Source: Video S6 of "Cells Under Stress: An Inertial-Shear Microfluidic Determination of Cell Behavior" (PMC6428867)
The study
The authors send single suspended cells through a microfluidic device with a cross-shaped junction, where an extensional flow with a stagnation point applies stress to them. They film cell shape at different flow rates and medium viscosities, in shear-dominant and inertia-dominant flow, and compare cell types and an actin-disrupting drug.

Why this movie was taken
It is an example of the recordings used to track the shape of individual cells over time. The cells are untreated HL60 (human leukemia line, non-adherent), suspended in buffer thickened with methylcellulose (33 cP), at 5 µL/min, the shear-dominant regime. High-speed brightfield, single view, no fluorescent marker. The channels are PDMS, 35 µm wide and 25 µm high at the junction. The text gives about 7000 frames per second for this condition; no clock or scale bar is evident in the frames supplied. Which arms are inlets and which are outlets is not labelled.

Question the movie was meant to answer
Does the shape of an HL60 cell change as it moves through the junction and along the channel, and if so, how and when?

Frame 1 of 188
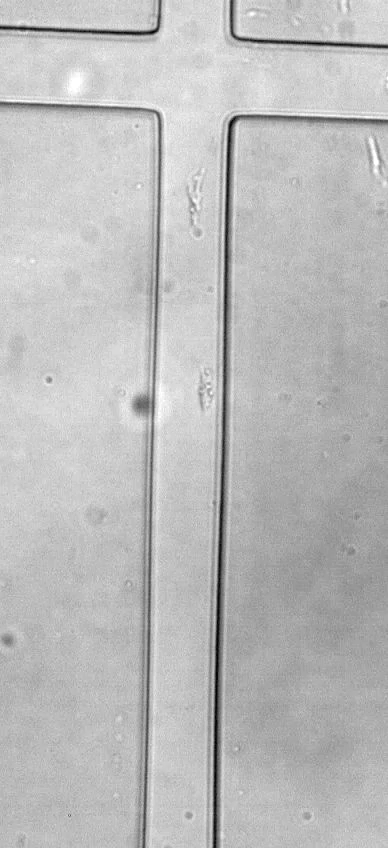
An HL60 cell is a round, non-adherent leukemia cell, known from other work to be roughly 12 µm across, with a large nucleus filling much of it. In suspension, tension in the actin cortex beneath its membrane keeps it near-spherical, while cortex, cytoplasm and nucleus together resist deformation elastically and viscously. At the cross, opposing streams should meet at a stagnation point and leave through the other two arms, compressing a cell along the inflow axis and stretching it along the outflow. Methylcellulose raises the viscous stress, so shear rather than inertia should dominate. At about 7000 frames per second the whole movie lasts some 27 ms, too short for much active actin remodelling, so any shape change will mainly report passive mechanics: how far the cell yields, and whether it recovers downstream, where channel shear may still act on it.

At this moment no cell can be identified in the junction or in the long arm below it, so this frame gives an empty-channel baseline and no resting shape. The two ragged marks in that arm lack a cell's smooth, closed outline and are probably residue or surface defects; whether they stay put will test this. Flow direction cannot be judged from a single frame.

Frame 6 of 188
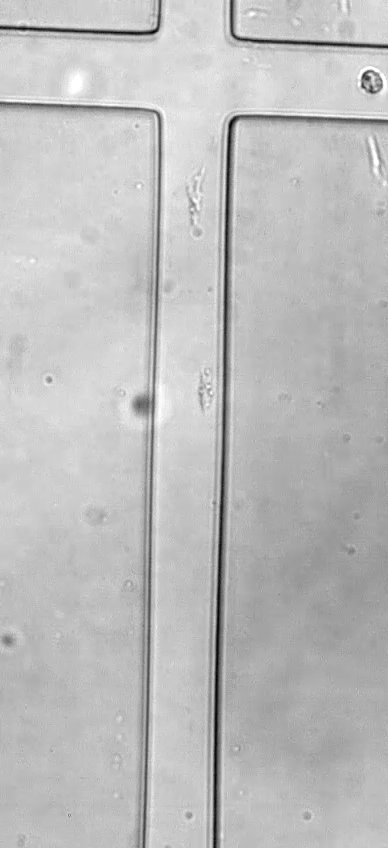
An HL60 cell is being carried by the viscous buffer down one side arm toward the cross, which identifies that arm as an inlet. It slides in at roughly 2–3 µm per frame, using the 35 µm channel width as a ruler. Its outline is smooth but not circular: it is a mild oval, about 10 by 12 µm, with its long axis lying mostly across the arm and tilted some 25° from the perpendicular. An axis that lines up with neither the flow nor the walls suggests that this oval belongs to the cell, probably set by its cortex and an off-centre nucleus, rather than being drawn out by the arm's shear. The mottled interior probably reflects nucleus and granular cytoplasm, but the nucleus cannot be separated out.

The cell rides close to the arm's midline, where velocity gradients are weakest and nearly balanced on both flanks, so little distortion is expected yet. This gives the pre-junction shape, oval rather than round, for later comparison. Its path also points close to the likely stagnation point, where extension should be strongest. The ragged marks in the long arm have not moved, supporting adherent residue or surface defects.

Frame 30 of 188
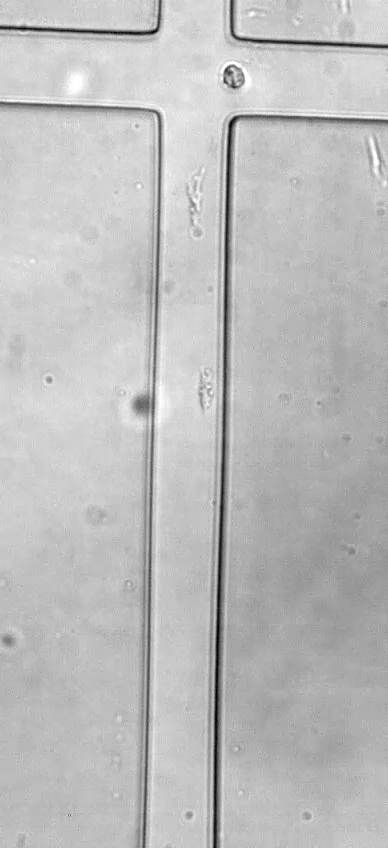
The HL60 cell has reached the mouth of the cross, level with the wall corners where the inlet opens, and keeps the same tilted oval it arrived with, about 10 by 12 µm (aspect ratio 1.20). It travelled about 65 µm in 24 frames, nominally 3.4 ms, at about 2.8 µm per frame along the arm's midline. Neither the aspect ratio nor the tilt changed on the way. A shape being slowly drawn out by the arm would have drifted, so the oval is probably the cell's own resting form, with cortex and interior resisting the small, balanced shear on its two flanks.

Over the last few frames the cell has begun to slow, by roughly 15%, as the opposing stream starts to brake it. The ratio of its size across the inlet to its size along it is only just rising, from about 1.12 to 1.13, the direction expected when opposing inflow begins to compress a cell, though this is still at the edge of what can be measured. Its approach along the midline should give it a relatively long stay near the stagnation point.

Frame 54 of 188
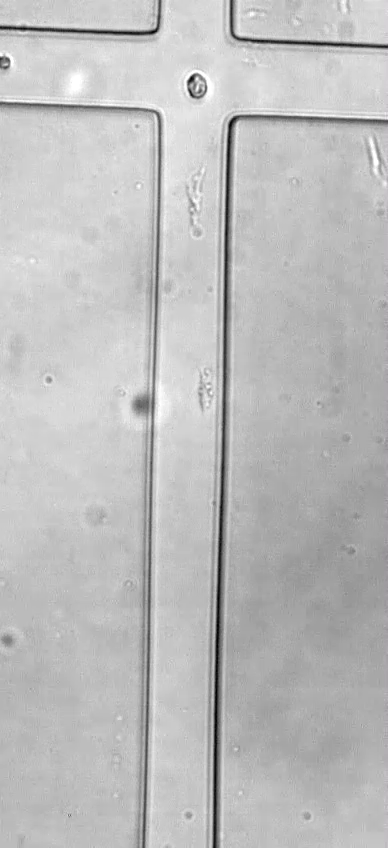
The HL60 cell has been caught near the stagnation point and is now yielding to the extensional flow. As opposing streams brake it, its inward advance falls from about 2 µm per frame to almost nothing, while a slow drift toward the long arm speeds up, reaching about 5 µm by the end. This marks the long arm as an outlet. A second, smaller body now appears at the outer end of the opposite side arm, consistent with that arm being the facing inlet.

The first cell lengthens along the outflow and narrows along the inflow, from its tilted 10 by 12 µm oval to about 9.5 by 12.5 µm; its aspect ratio climbs steadily from 1.20 to 1.31. Its long axis also swings by some 15° toward the outflow, so part of the extra length in that direction is reorientation of an already oval cell and the rest is true stretch. The internal pattern changes during the same frames, so the contents were probably rearranged, although a roll out of the plane would look similar. The smooth outline shows no visible blebbing or rupture. Within these nominal 3.4 ms the cortex and interior probably deform passively, with their viscosity limiting how fast the cell lengthens.

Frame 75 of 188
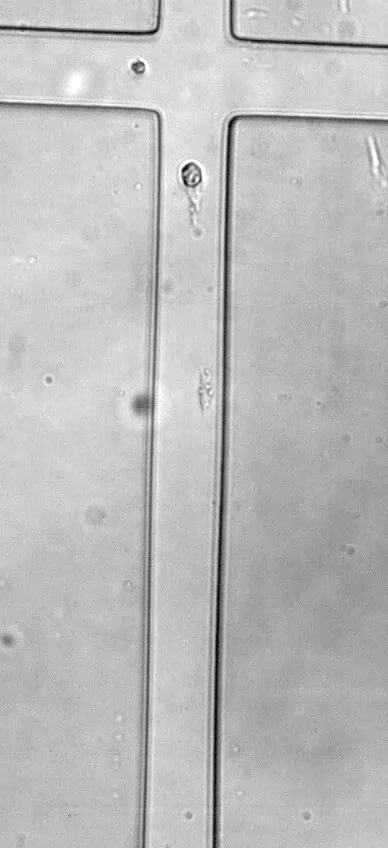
The HL60 cell passes its greatest stretch and then starts to recoil as it leaves the stagnation region through the long arm. Its aspect ratio peaks at about 1.32 (roughly 9.5 by 12.5 µm) around frames 56–60, stays near 1.30 while it gains speed, and falls to about 1.24 by the end. It accelerates from under 1 to nearly 3 µm per frame, then levels off. During the acceleration its leading side sits in faster buffer than its trailing side, which maintains the pull. A fluid element gaining speed this way would lengthen at least threefold, so cortex, cytoplasm and nucleus together resist most of the imposed strain.

The recoil sets in as the acceleration fades, as expected if elastic stress stored in cortex and interior pulls the cell back once the viscous pull weakens. It is already under way before the cell overlaps the fixed ragged mark, so the mark does not create it. The outline remains closed, without visible blebs, and the cell crosses the mark without catching, suggesting that the mark lies at another depth.

A smaller, nearly round body, about 7 by 8 µm, approaches along the opposite arm at about 3.1 µm per frame, confirming that arm as the facing inlet. It may be a small cell or a fragment.

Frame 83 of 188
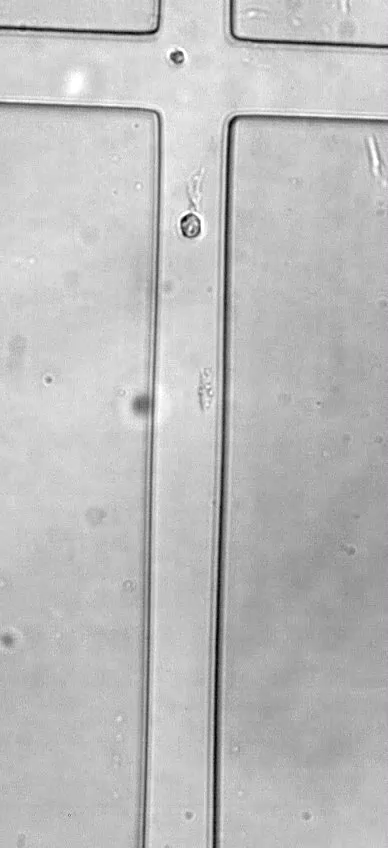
The HL60 cell has entered steady flow in the long outlet and is continuing to recoil. Its aspect ratio is now about 1.2, roughly 10 by 12 µm with the long axis within about 10° of the flow, down from 1.32 at its most stretched, although the fixed ragged mark overlaps its outline here and makes single values uncertain. It advances at an even 3.0 µm per frame (about 24 µm in a nominal 1.1 ms), so the extensional pull has largely ended and stored elastic stress in cortex and interior is free to shorten it, slowed by their own viscosity and by the thick buffer. It crosses the ragged mark with no change of speed, further evidence against contact.

The smaller body is now in the cross, where opposing flow brakes it from about 3 to under 2 µm per frame and turns it toward the short arm, marking that as the second outlet. It entered slightly on that side of the dividing streamline. Its outline shows no stretch beyond its own frame-to-frame scatter, being small and still in the junction.

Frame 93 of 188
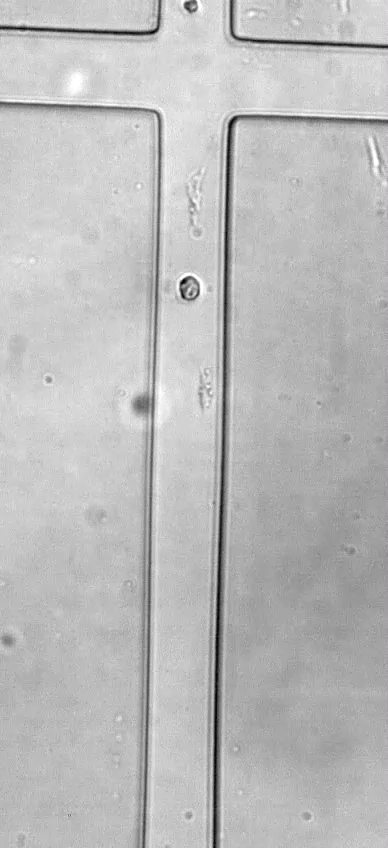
The HL60 cell, now clear of the ragged mark, shows that much of the stretch has gone: its aspect ratio is about 1.23, roughly 10 by 12 µm, compared with 1.32 at the peak and 1.20 before the junction. The remainder is being lost only slowly over these nominal 1.4 ms, as expected for a viscoelastic body whose internal friction damps the last of the recoil. It covers about 30 µm at a steady 3.0 µm per frame, so no further extensional pull is evident. Its internal dark and bright patches hold the same pattern, so it is not tumbling, as expected near the midline where shear on the two flanks is balanced. The small round mark uncovered behind it stays put, which argues against a bleb shed into the flow.

The smaller body leaves through the short arm, confirming it as the second outlet. It speeds up from about 2 to 3 µm per frame and shows no lasting stretch; its small size or greater stiffness could explain this, but its identity is uncertain.

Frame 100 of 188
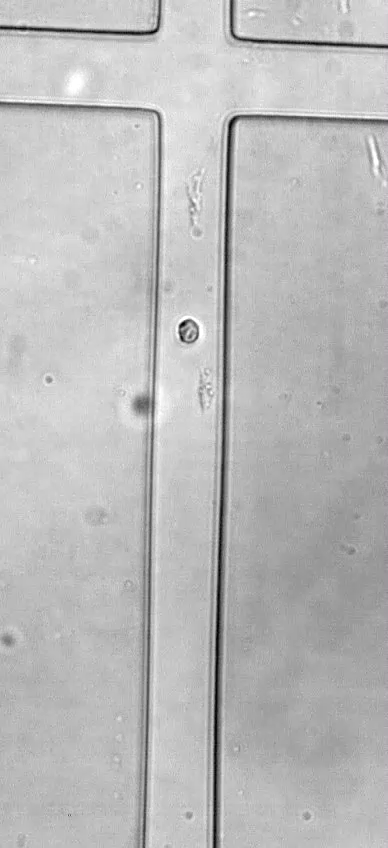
The HL60 cell is finishing its recoil. Its aspect ratio eases from about 1.23 to 1.20–1.21 while it coasts down the long outlet, close to the 1.20 it had before the junction, at about 10 by 12 µm. Its speed holds at about 3.0 µm per frame (roughly 21 µm in a nominal 1.0 ms), so the buffer is no longer stretching it.

Recovery has now run for more than 3 ms beyond the acceleration. This is what elastic return of cortex, cytoplasm and nucleus, damped by their viscosity, should look like, and it is too fast for much active actin remodelling. What remains is not a failure to recover: the cell was already oval on arrival. Its long axis, however, now lies within about 10° of the outlet instead of some 25° from it, so the junction has reoriented the cell even as its stretch fades. The dark patch and pale streak inside keep nearly the same pattern, so the cell is not tumbling.

The smaller body has left view through the short arm, and the junction is empty again, so no further cell is being stretched for now.

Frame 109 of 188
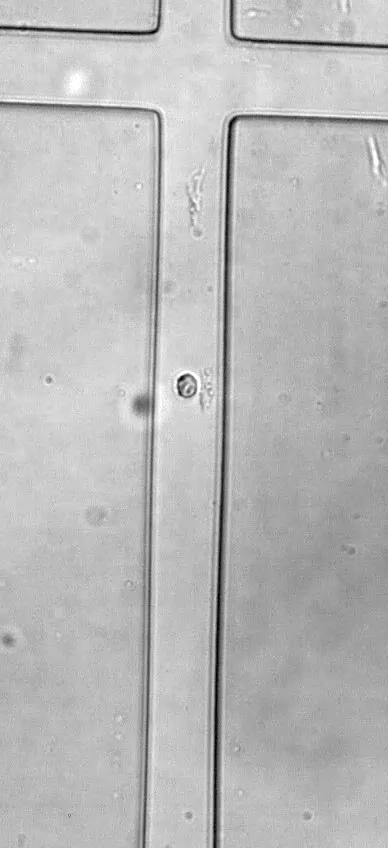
The HL60 cell has nearly regained its pre-junction shape: its aspect ratio is about 1.205, roughly 10 by 12 µm, with little change over this interval. It covers about 26 µm in a nominal 1.3 ms at a steady 2.9 µm per frame, so the buffer adds no clear axial stretch. With roughly 5 ms gone since the acceleration ended, most of the elastic energy stored in cortex, cytoplasm and nucleus has evidently been released.

The long axis is turning very slowly toward the outlet direction, by a degree or two here. That is a hint that shear on the two flanks is not perfectly balanced and the cell is a fraction of a micrometre off the midline.

The cell draws alongside the second ragged mark without slowing or being deflected, so that fixed material exerts no visible force on it. Its dark patch stays on the same side, arguing against tumbling.

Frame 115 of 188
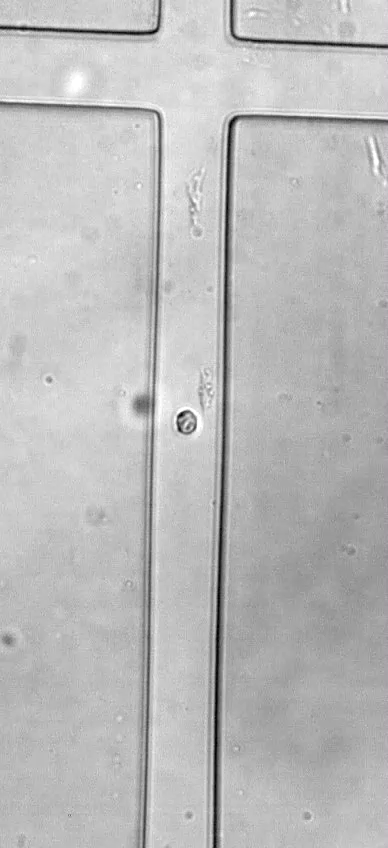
The HL60 cell is now back at its pre-junction proportions, an aspect ratio of about 1.19–1.20 at roughly 10 by 12 µm, against 1.32 when most stretched. Recoil is therefore complete within measurement error, some 45 frames, nominally about 6 ms, after the acceleration ended. In other HL60 cells at this flow rate and viscosity, strain fades with a mean relaxation time of 3.5 ms (PMC7039955), so recovery over a few such times is expected of a passive viscoelastic body. The cell moves about 17 µm at a steady 3.0 µm per frame, and its dark patch keeps its place, so it shows no tumbling.

The cell has cleared the second ragged mark without a change in speed, path or outline, so it neither adhered nor was visibly squeezed there.

One caution on timings: 7000 frames per second gives about 20 mm/s, whereas 5 µL/min split between two such outlets should average nearer 50 mm/s. Frame rate or flow may differ from nominal, so times in milliseconds are provisional.

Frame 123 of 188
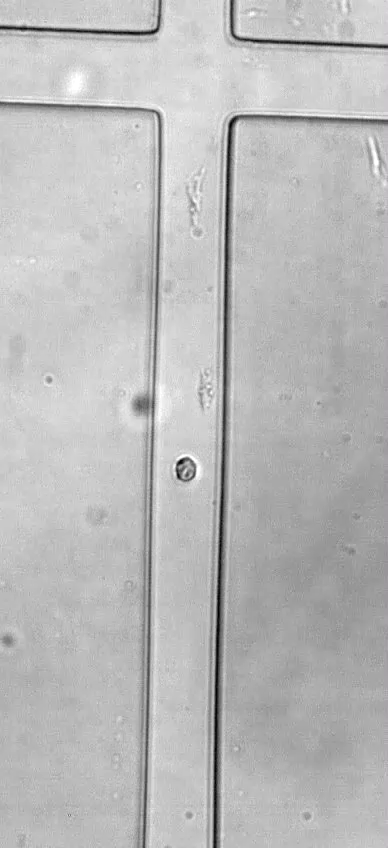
The HL60 cell holds the shape it had before the junction, an aspect ratio of about 1.19 at roughly 10 by 12 µm, with no change beyond frame-to-frame variation. It moves another 23 µm in a nominal 1.1 ms at about 2.9 µm per frame.

A shape that has returned to its starting value and stopped changing is best read as the cell's own resting oval: the flow stretched it, the stretch was released, and no residual deformation is resolved. Cortex, cytoplasm and nucleus thus behaved as an elastic body with viscous damping, without visible plastic change. Channel shear may still contribute slightly, but it need not be invoked.

The long axis now lies almost along the outlet, having turned slowly by about 5° over the last 30 frames, and the dark patch and pale streak follow it without visible tumbling. Now that the cell is well clear of the fixed mark, its smooth, closed outline shows no delayed deformation or blebbing.

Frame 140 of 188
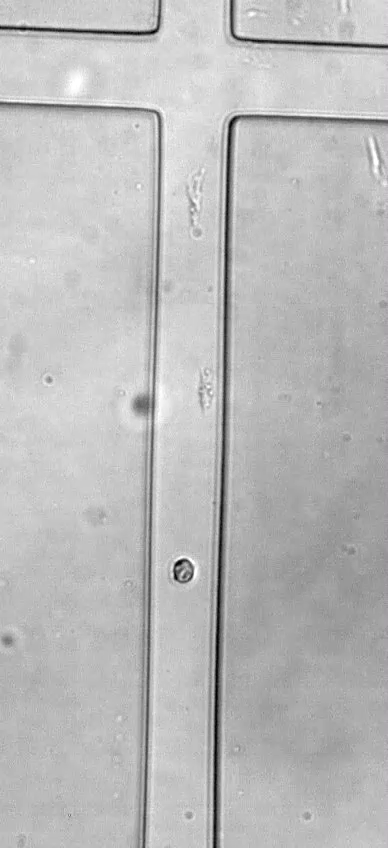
The HL60 cell keeps its recovered shape, about 10 by 12 µm with an aspect ratio of 1.19, while it covers about 48 µm in 17 frames, nominally 2.4 ms, at about 2.9 µm per frame. No further recoil is left to see.

Its long axis goes on turning slowly and has now swung through the outlet direction to a degree or two on the other side. This bears on why the cell is oval. In cells that shear holds elongated, the long axis keeps a steady angle to the flow while the contents circulate inside (PMC9576269). Here the aspect ratio stays constant as the axis turns across the flow, and the dark patch and pale streak turn with it. That favours an oval built into the cell, perhaps by its nucleus and cortex, carried round as one soft solid. The turning is slow enough to fit a path a fraction of a micrometre off the midline, where shear on the flanks is slightly unequal. The outline stays smooth and closed, without resolvable blebs.

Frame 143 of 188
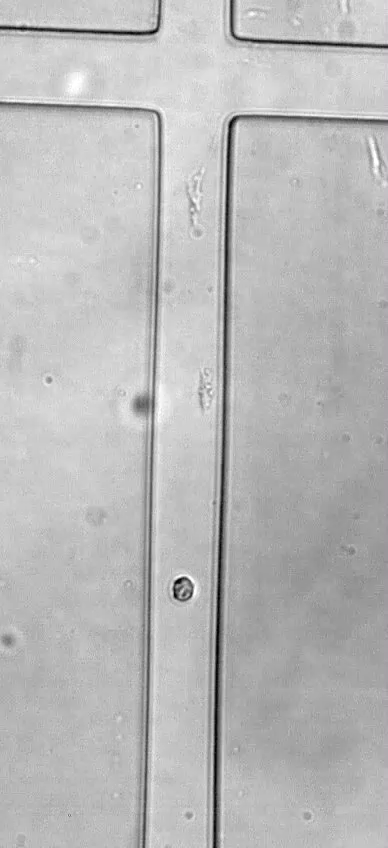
The HL60 cell shows no visible change in shape over this very short interval. It stays about 10 by 12 µm with its long axis almost along the outlet, while the buffer carries it roughly 9 µm in three frames (nominally 0.4 ms) at about 2.9–3.0 µm per frame. Having already recovered its pre-junction proportions, it has no resolvable recoil left to show.

The dark patch near the trailing edge and the pale streak beside it keep their places relative to each other and to the outline. The cell's contents therefore show no obvious circulation of the kind a simple liquid drop might develop in channel flow. This fits a cell whose cortex, nucleus and crowded cytoplasm move together largely as a soft solid on this timescale, although slow internal motion would be missed.

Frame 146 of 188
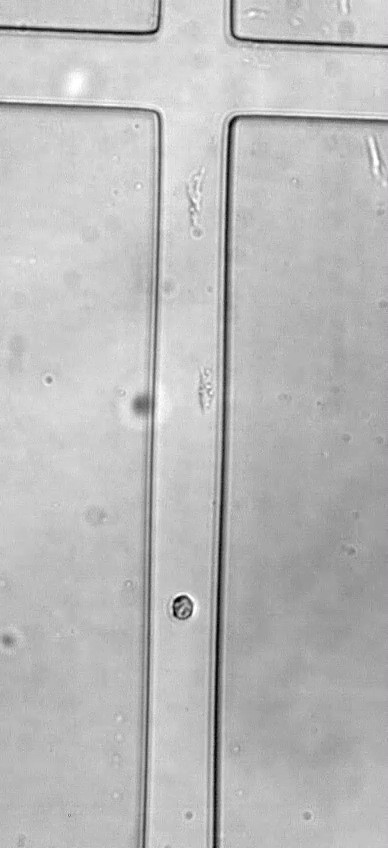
The HL60 cell again shows no resolvable change. It remains about 10 by 12 µm, aspect ratio 1.19, as the buffer carries it roughly 9 µm in three frames at about 2.9–3.0 µm per frame, close to the midline. The dark patch near its trailing edge and the pale streak keep their places, so it does not visibly stir its contents.

The recovered shape has now been steady for about 30 frames, nominally 4 ms. With flow conditions unchanged, this stretch of channel offers little new test of shape, but it does show that the cell did not go on rounding toward a sphere once its stretch was lost. That is expected if the oval is its resting form, with cortical tension already balanced by nucleus and cytoplasm.

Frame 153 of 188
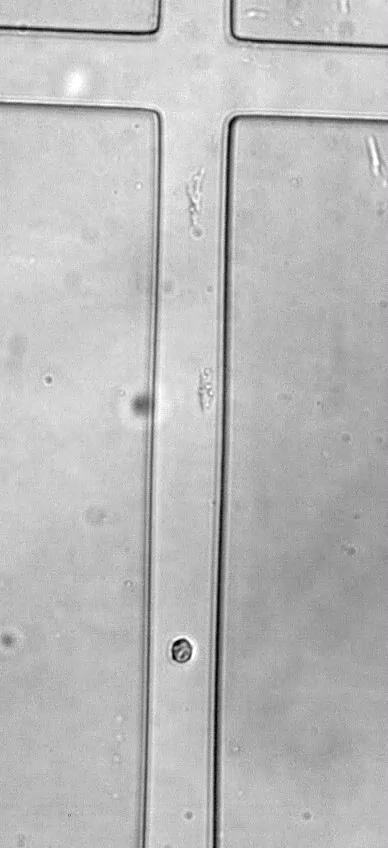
The HL60 cell keeps its resting oval, about 10 by 12 µm, aspect ratio 1.19, with no change beyond frame-to-frame variation. The buffer carries it roughly 21 µm in seven frames (nominally 1.0 ms) at about 2.9–3.0 µm per frame. Its long axis has drifted to about 4° beyond the outlet direction, taking the dark trailing patch and pale streak with it.

A rough estimate shows why shear might have been expected to matter. At this speed in a 25 µm high channel filled with 33 cP buffer, the stress near the cell's edges should be tens of pascals, against an HL60 stiffness of about 300–400 Pa in other work (PMC7039955, PMC6346011), so a small elongation along the flow is possible. Methylcellulose thins under shear, however, and the frame rate is uncertain. In a similar channel at a mean stress of about 140 Pa, HL60 cells become bullet-shaped (PMC6346011); no clear front-to-back asymmetry is resolved here. The turning axis and the matching pre-junction shape suggest that shear contributes little.

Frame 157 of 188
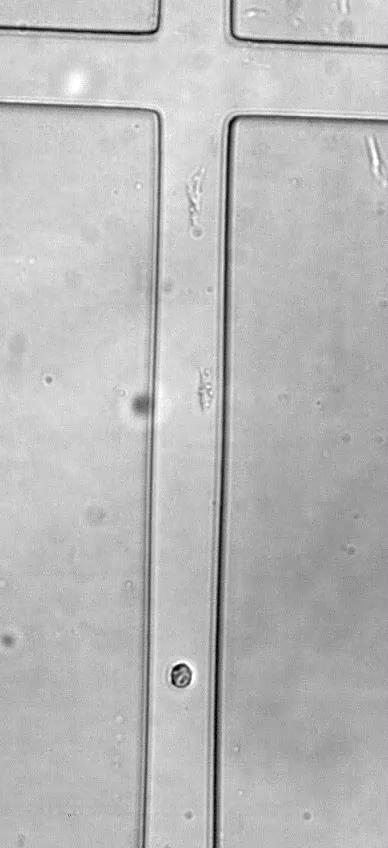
The HL60 cell shows no resolvable change in shape. It stays about 10 by 12 µm while the buffer carries it roughly 12 µm in four frames (nominally 0.6 ms) at about 3.0 µm per frame. The dark trailing patch and pale streak keep their places within the outline, so there is no visible internal stirring.

The recovered shape has now held for about 40 frames, nominally 6 ms, some 80 frames after the acceleration ended. Elastic recoil of cortex, cytoplasm and nucleus is over within what can be detected. Active rounding by actin and myosin, known from other work to take seconds or longer, would not be expected in this window, so the return to the pre-junction shape was almost certainly passive.

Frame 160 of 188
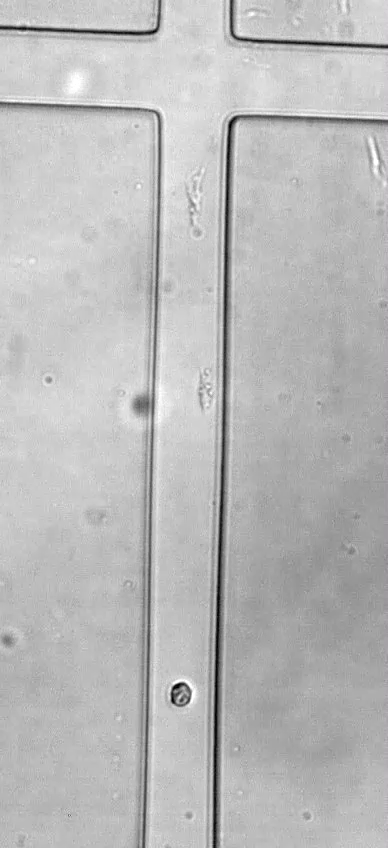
The HL60 cell keeps its recovered oval, about 10 by 12 µm, as the buffer carries it roughly 9 µm in three frames at about 3.0 µm per frame.

Its slow turning over the longer run constrains where it rides. Since frame 93 the long axis has swung about 15° in the plane of view, through the outlet direction, while the cell travelled about 195 µm. By a rough estimate that does not depend on frame rate, this is what a path about half a micrometre to the side of the midline would produce. The depth, which a single view cannot show directly, is limited in the same way. A cell riding even about 3 µm above or below mid-height would meet faster buffer on one face than the other and should have rolled, or its surface circulated, by roughly half a turn. The dark trailing patch and pale streak show no such turnover, so the cell is probably near mid-height as well as the midline, with shear acting nearly evenly around it.

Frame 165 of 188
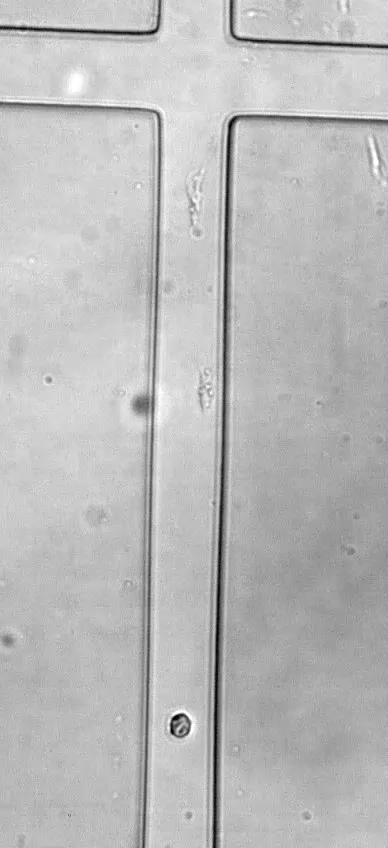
The HL60 cell still holds its recovered shape. It stays about 10 by 12 µm, aspect ratio 1.18, as the buffer carries it roughly 15 µm in five frames (nominally 0.7 ms) at about 3.0 µm per frame near the midline. Its long axis now lies about 8° beyond the outlet direction.

The dark patch and pale streaks keep their places within the outline and turn with it, so the cell is rotating very slowly as one body and not circulating its contents. Its outline looks slightly angular rather than a perfectly smooth ellipse, though this is near the resolution limit. If real, that irregularity adds to the case that the shape belongs to the cell itself, perhaps from uneven cortex or an off-centre nucleus, since even shear on a uniform cell should give a smooth, symmetric form lined up with the flow.

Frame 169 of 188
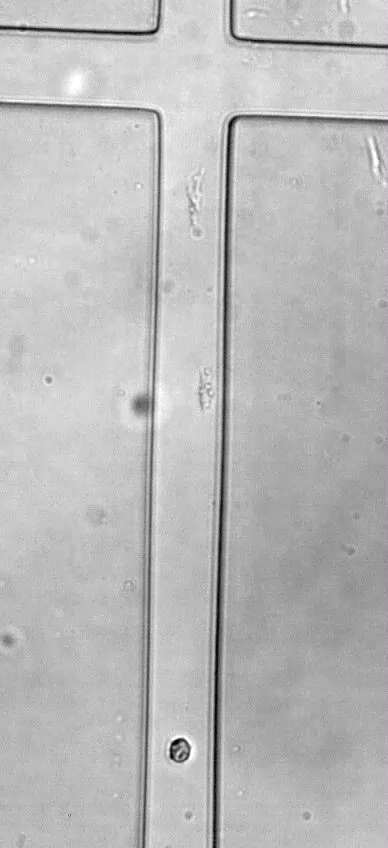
The HL60 cell stays in its recovered oval, about 10 by 12 µm with an aspect ratio of 1.18, as the buffer carries it roughly 12 µm in four frames (nominally 0.6 ms) at about 3.0 µm per frame. The slightly angular outline and the dark patch and pale streaks keep their places relative to one another in every frame, which modestly favours a real, cell-fixed irregularity and again shows no internal circulation.

The long axis is now about 9° past the outlet direction, whereas it lay about 8° short of it near frame 93. A small part of the fall in length along the outlet is therefore this turning, not further recoil: measured along its own axes, the cell has barely changed since about frame 115. Cortex, cytoplasm and nucleus appear to have returned to their resting arrangement, apart from any change too small to measure.

